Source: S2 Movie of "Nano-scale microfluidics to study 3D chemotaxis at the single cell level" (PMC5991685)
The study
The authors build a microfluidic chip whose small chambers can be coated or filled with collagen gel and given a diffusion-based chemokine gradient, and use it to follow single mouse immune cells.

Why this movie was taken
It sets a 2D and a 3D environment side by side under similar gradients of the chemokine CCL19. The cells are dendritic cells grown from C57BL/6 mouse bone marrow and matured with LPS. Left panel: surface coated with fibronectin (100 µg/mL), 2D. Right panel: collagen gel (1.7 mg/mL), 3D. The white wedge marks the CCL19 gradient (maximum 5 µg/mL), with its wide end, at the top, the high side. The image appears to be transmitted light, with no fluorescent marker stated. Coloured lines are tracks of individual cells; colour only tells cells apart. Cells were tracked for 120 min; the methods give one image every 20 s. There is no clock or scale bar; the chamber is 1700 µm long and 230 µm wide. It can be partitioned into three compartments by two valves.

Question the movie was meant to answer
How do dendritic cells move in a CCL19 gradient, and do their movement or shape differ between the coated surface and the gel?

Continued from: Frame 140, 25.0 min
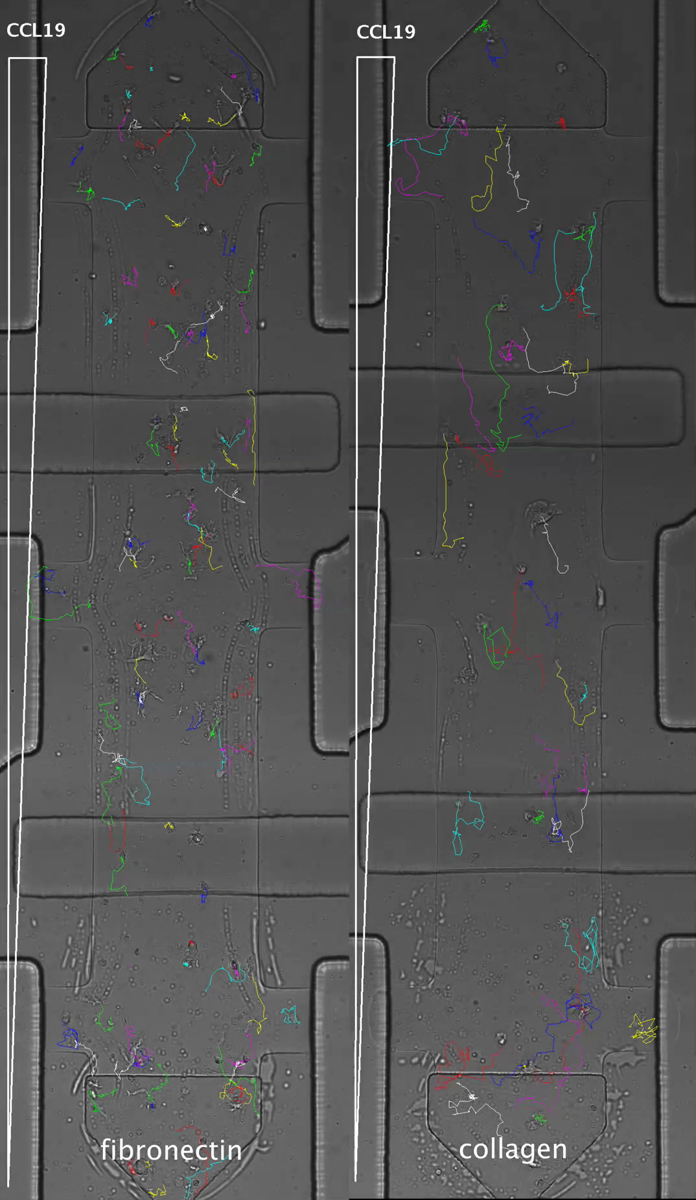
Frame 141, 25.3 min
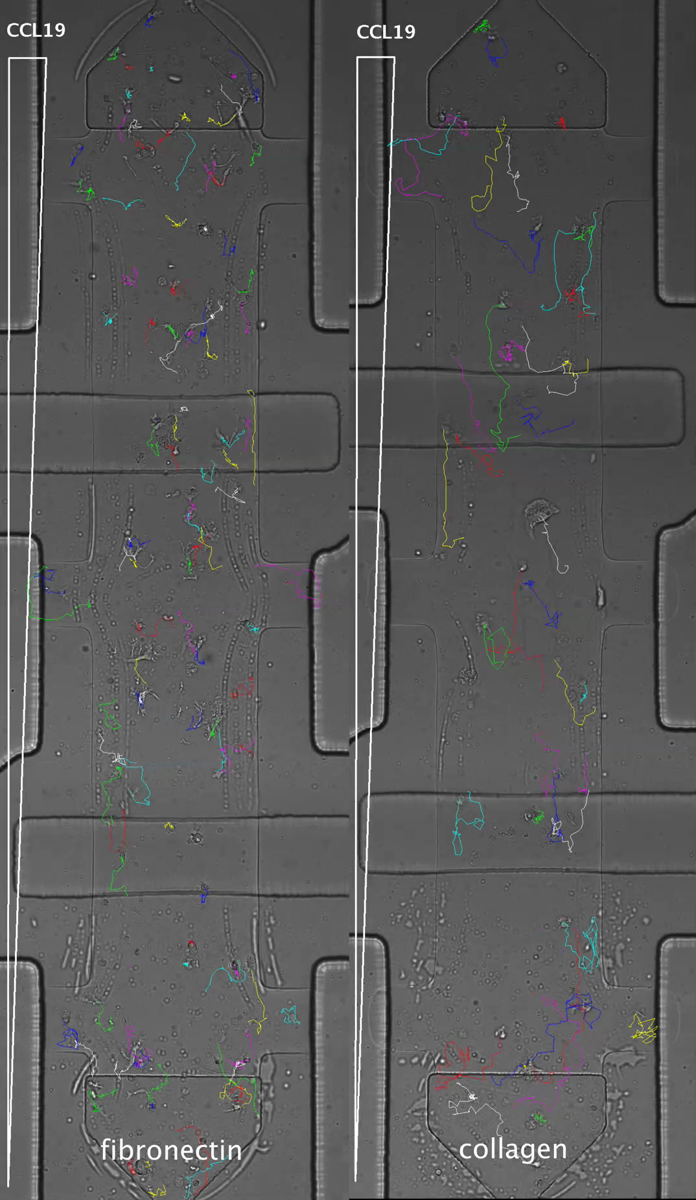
The dendritic cells mostly hold position over this 20-second step, and what activity there is stays at their edges. On fibronectin, a compact cell beneath the lower valve keeps short projections around much of its rim, which look slightly rearranged while its body stays put. Probably actin is pushing out and withdrawing small protrusions in several directions, with no one front strong enough to pull the cell toward CCL19. The branched cells farther toward the low side also keep their arms and places.

In collagen, the fastest runner has not clearly resumed its climb, so its pause now approaches a minute. The fan-fronted cell keeps its broad arch facing the CCL19-rich side without a measurable advance, so its polarity outlasts its pauses in movement. Neither population's distribution changes, and so short an interval cannot test chemotaxis.

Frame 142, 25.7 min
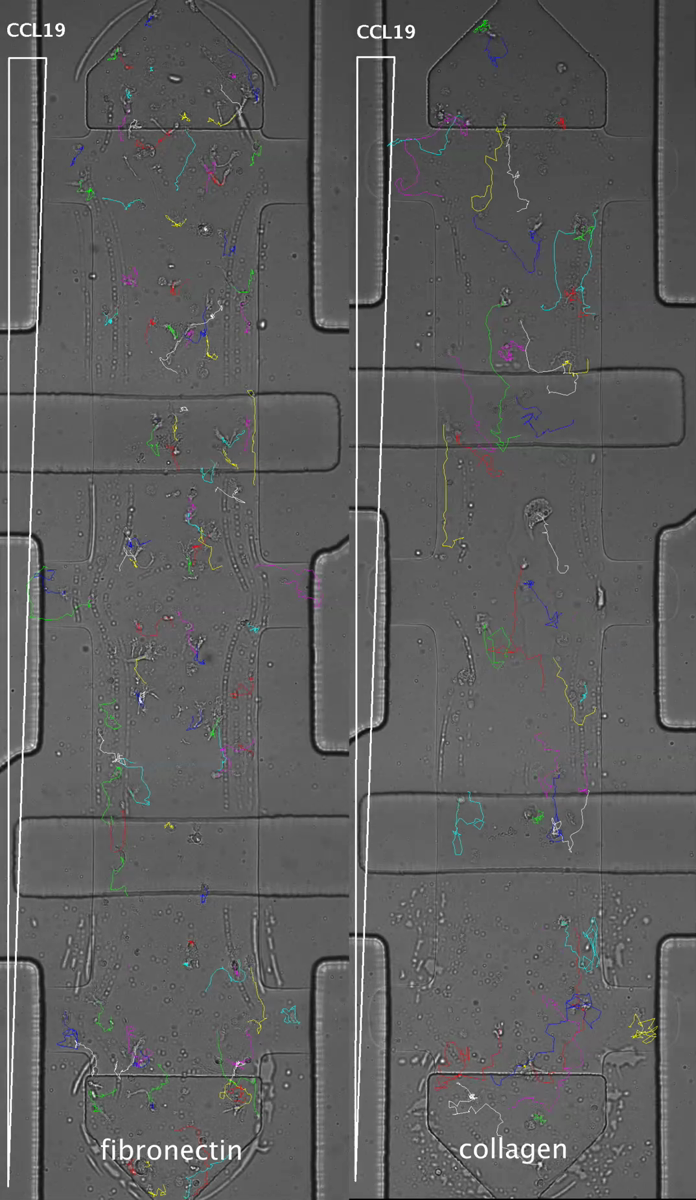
The fan-fronted dendritic cell in collagen appears to be drawing in one side of its protrusion: the flank farther from the fast climber's wall shrinks back and the broad arch becomes a narrower, rounder dome, while the body gains no clear ground toward CCL19. Within 20 seconds, a thin sheet can plausibly fold or retract if actin assembly stops supporting that side, perhaps helped by contraction, well before the nucleus moves. The cell may be dropping one set of pores, or the sheet's edge may simply have left focus. An earlier narrowing did not last, so this one need not mean the cell has chosen a route.

The paused fastest runner shows, at most, a slight shift toward CCL19, too small to call a restart. On fibronectin, the compact cell beneath the lower valve keeps its star of short projections, and its branched neighbours stay in place, still without one winning front.

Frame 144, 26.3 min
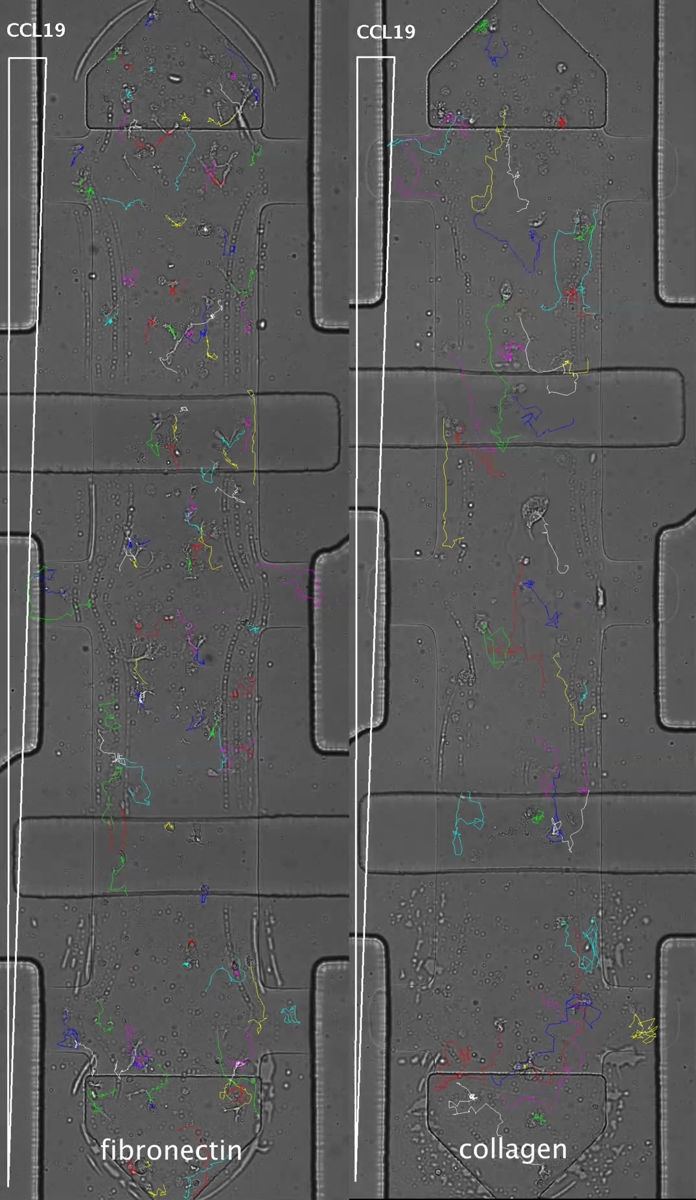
The paused fastest runner in collagen appears to be restarting its climb. Over these 40 seconds its body draws into a more compact form and edges roughly 5–8 µm up the CCL19 gradient, judged from chamber width, in two successive small shifts rather than one jump. Probably one actin front has found a pore that yields and the rear is now being pulled in behind it, after the sideways probing of the pause. The climber near the opposite wall, now within the upper valve, gains a similar few micrometres, so its movement continues too.

Farther toward the high side, another cell turns its long axis across the gradient while gaining almost no ground, so polarity can swing within a minute without displacement. The fan-fronted cell keeps its narrower dome; the withdrawn flank has not clearly re-spread, though this is still short.

On fibronectin, the branched cells stay in place, consistent with adhesions still sharing the load.

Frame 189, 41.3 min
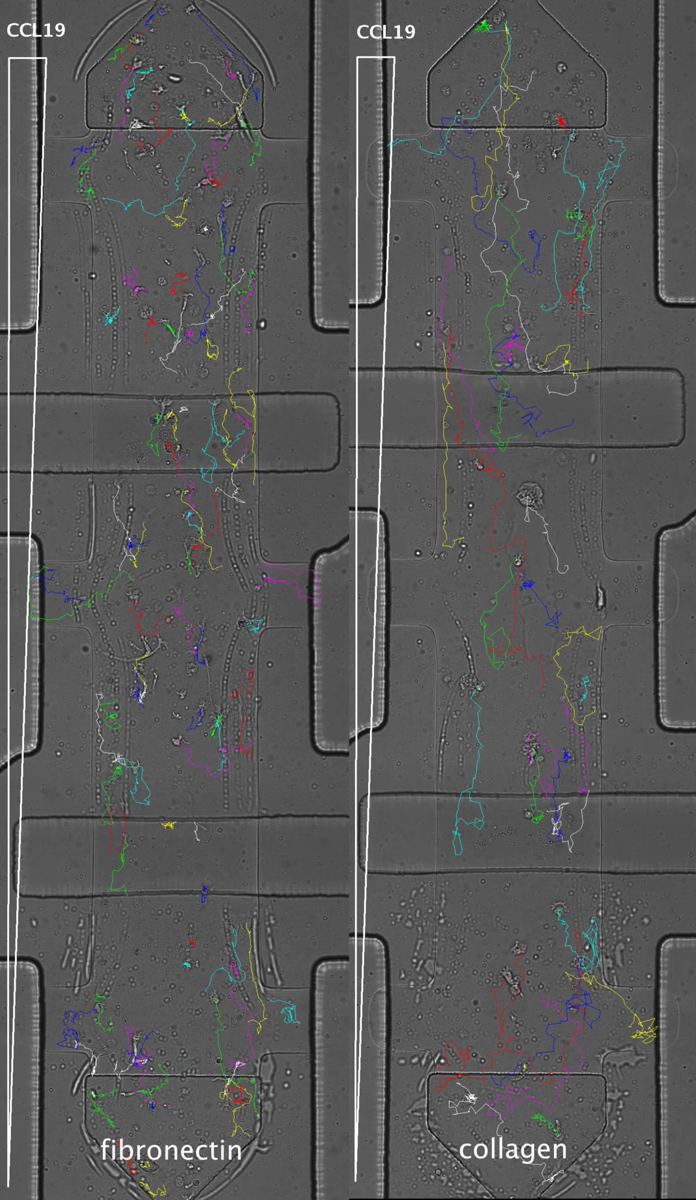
Dendritic cells in collagen are now making long runs up the CCL19 gradient, and the first are reaching its high end. The restarted fast runner climbs roughly 130 µm in these 15 minutes, judged from chamber width, slowing briefly early on. A second cell crosses its path, detours sideways and climbs a similar distance. Near the lower valve, a formerly looping cell makes an almost straight run of about 150 µm. At about 9–10 µm/min, such runs from separate places strengthen the case for CCR7 guidance. The fan-fronted cell gains only about 20 µm and its front is broad again, while a compact cell that started behind it passes it and gains about 130 µm; spreading a front wide probably costs speed in a mesh.

On fibronectin, directed climbing has become common: about twenty track segments gain more than 30 µm and two lose that much, against twenty-one and none in collagen. The longest, roughly 70–80 µm, are only about half as long. The star-shaped cell in the lower valve draws out into a long, thin cell whose leading end passes the valve's high-CCL19 edge, so one front has probably won while the rear releases slowly. Adhesion seems to slow these cells more than it misdirects them.

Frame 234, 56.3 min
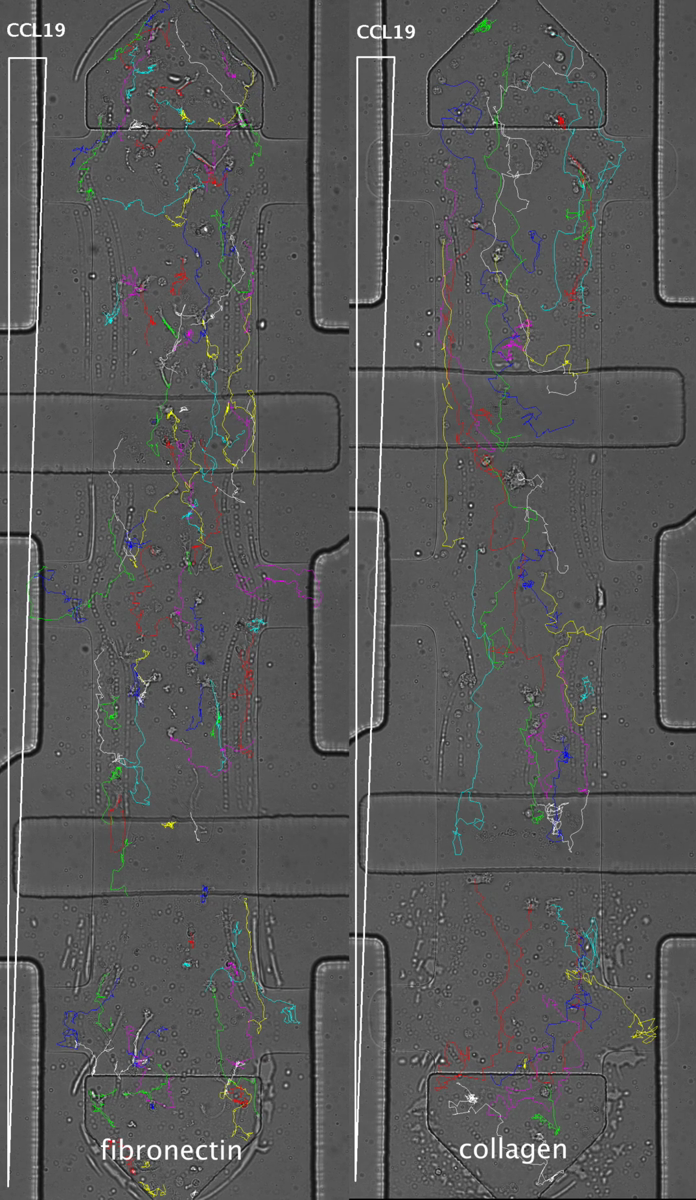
Dendritic cells in collagen keep climbing toward CCL19 in separate parts of the gel, and several now share a route. Near one wall above the upper valve, three follow almost overlapping paths; two gain roughly 100–130 µm, judged from chamber width. They probably use a permissive gap along the wall, or one opened by a leading cell, so part of their straightness may come from structure. The run begun near the lower valve adds about 180 µm elsewhere, which still favours CCR7 guidance.

The fan-fronted cell climbs perhaps 35 µm, then stalls. A compact neighbour comes up from behind, touches it for about three minutes and moves on ahead, while the broad cell stretches sideways after it and then contracts. Broad protrusion still does not ensure translocation. Vanished tracks at the high end are lost tracking.

On fibronectin, about twenty-six track segments climb more than 30 µm, up to 80–90 µm, and only one descends that far; some paths reach the narrow tip. Near the low end, formerly branched cells are now long, with one broad front facing CCL19 and a trailing rear. Their direction is as consistent as in collagen, but their gains are smaller, probably because adhesions must be released before the rear can follow.

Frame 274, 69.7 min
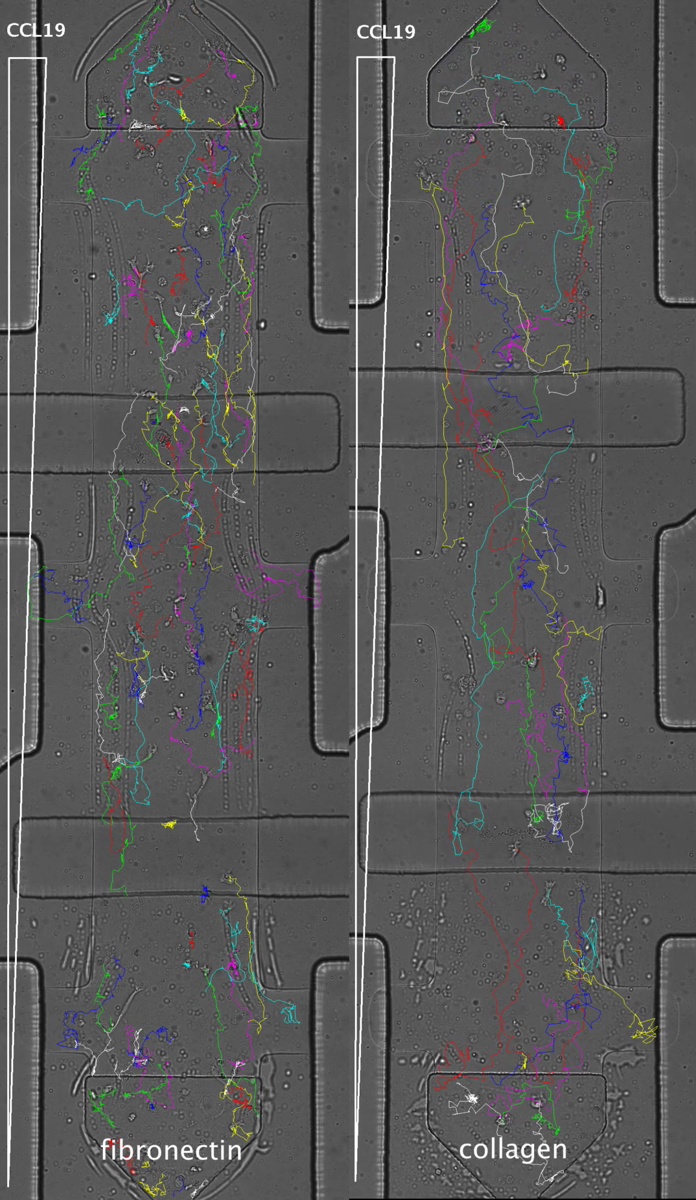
Dendritic cells in collagen keep climbing toward CCL19, but the routes they shared near the wall now diverge. Above the upper valve, the straight wall runner gains about 60 µm in the first four to five minutes, judged from chamber width. It then nearly stops where the wall gives way to the side opening, spreading irregular protrusions and turning sideways. A neighbour passes it and climbs on, about 120 µm in all, to just short of the narrow tip. The cue is therefore still readable nearby. Probably the wall channelled the first cell, and without that guide its fronts compete again.

The long runner from the lower valve crosses the chamber obliquely, climbing about 150 µm, and another cell enters the lower valve from the low side. The fan-fronted cell, now smaller in outline, lags at the upper valve's low-side edge.

On fibronectin, climbing is widespread: about twenty-three track segments gain more than 30 µm, the longest roughly 60–70 µm, and none descends that far. One long cell above the lower valve ends in a forked front pointing toward CCL19. Two branches of one front can probably still compete after the cell has chosen its overall direction, so adhesion limits the pace more than the heading.

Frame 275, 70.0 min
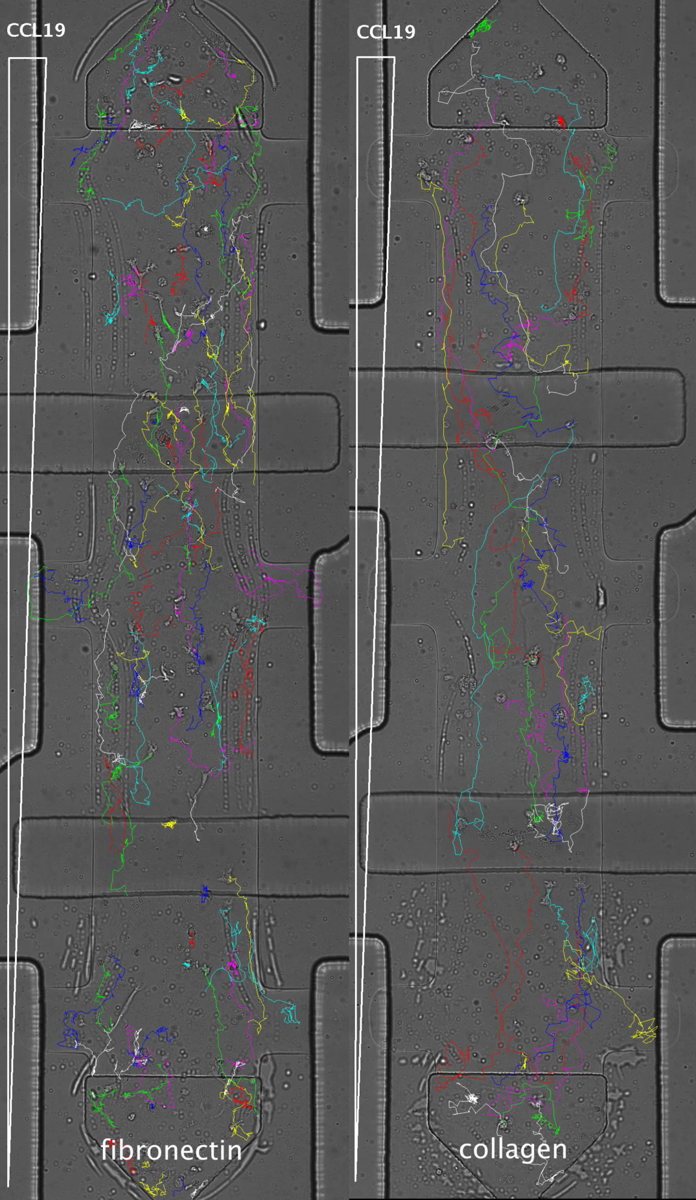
The dendritic cells keep reshaping over this 20-second step but gain little ground, so their edges again change faster than their bodies move. In collagen, the wall runner stalled at the side opening keeps uneven arms and looks slightly more drawn out, without resuming its climb. Its fronts are probably still competing, as expected if it has lost a guiding wall, though a tight patch of gel could also hold it.

A cell in mid-chamber, between the upper valve and the high end, changes more clearly: its sideways-spread front draws into a rounder, knobbly form while it edges at most a few micrometres toward CCL19. Contraction may be gathering the cell behind a narrower set of protrusions, but one step cannot show whether an advance will follow.

The fan-fronted cell stays compact at the upper valve's low-side edge. On fibronectin, the branched cells show no clear displacement, so the 2D–3D comparison is unchanged.

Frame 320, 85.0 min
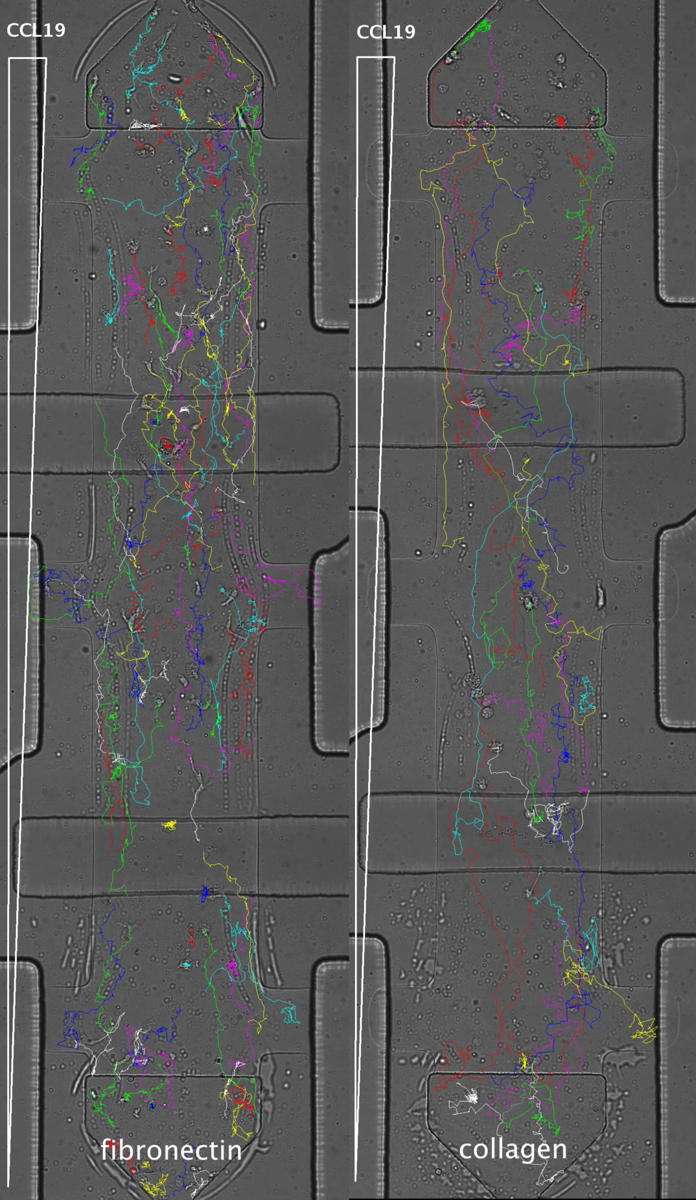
Dendritic cells in collagen are recovering from stalls and climbing without a wall. The runner stuck at the side opening stretches into a long shape over about five to seven minutes, then heads back toward mid-chamber and climbs. Near the base of the CCL19-rich tip it meets the formerly rounded mid-chamber cell, which has climbed about 100 µm (judged from chamber width). Probably one front finally won and contraction pulled the rear after it. Losing the wall delayed this cell but did not trap it, and the convergence could reflect a shared cue, shared gel routes or the narrowing chamber.

Two others cross the upper valve and gain roughly 170 and 140–150 µm, about 9–11 µm/min. The fan-fronted cell gains only about 60 µm, and its sheet re-spreads late, so its compact phase was temporary.

On fibronectin, about thirty-one track segments climb more than 30 µm, the best roughly 100 µm, and none descends that far. They start in all parts of the chamber, from the low end to the tip, so the surface-bound cells are reading the gradient too. What separates the two settings is pace: adhesion and slow rear release probably hold fibronectin cells below the speed of the fastest collagen cells.

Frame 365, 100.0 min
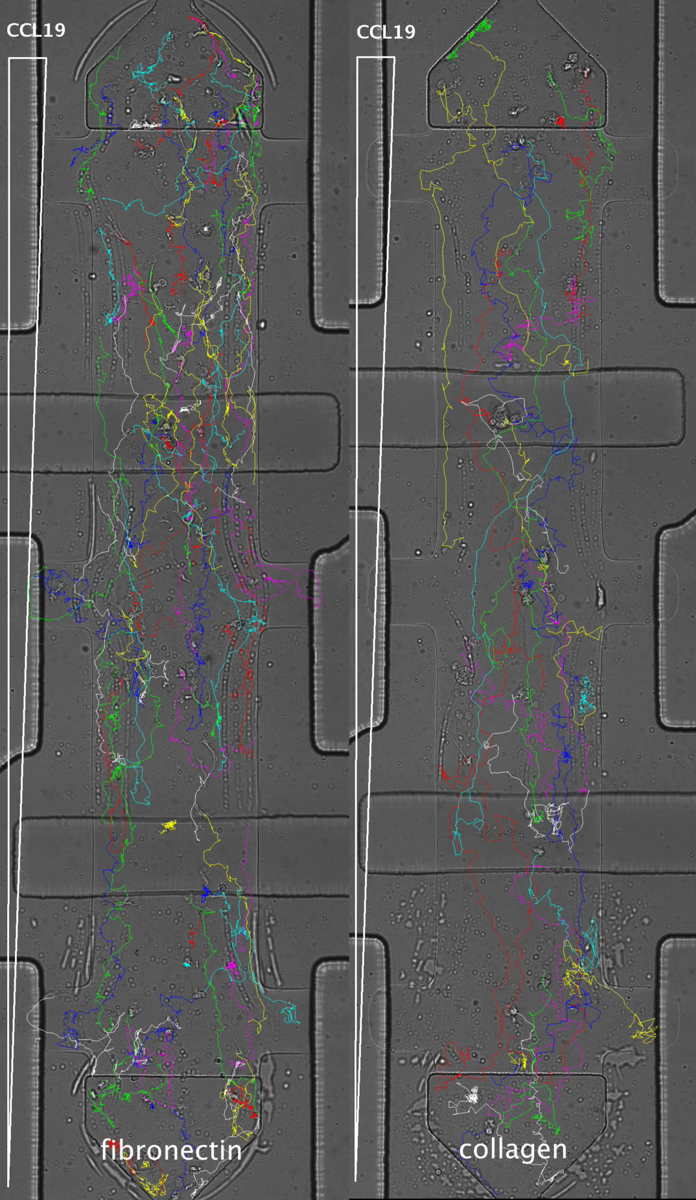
Dendritic cells in collagen keep reaching the CCL19-rich end, but cells in the same chamber now respond very differently. A compact cell above the upper valve climbs about 190 µm (roughly 12–13 µm/min, judged from chamber width), slows, and meets a cell already turning sideways just below the tip. Another path continues deep into the tip. The slower pair may be sensing a flatter gradient, desensitising CCR7 or obstructing each other.

The large, ragged cell in the upper valve, which a continuous track links to the fan-fronted one, crawls across the gradient for about ten minutes, slips roughly 30 µm toward the low side, then turns back across the chamber and ends beside a newcomer. Its broad front probably keeps splitting between pores, so its stable-looking polarity did not ensure guidance. Compact cells, with contraction better coupled to one front, may translocate more easily.

On fibronectin, about twenty-five track segments climb more than 30 µm and none descends that far; one near the lower valve gains roughly 80 µm and one at the upper valve about 100 µm. Guidance in 2D is therefore neither rare nor confined to one region, only slower than the best collagen runs.

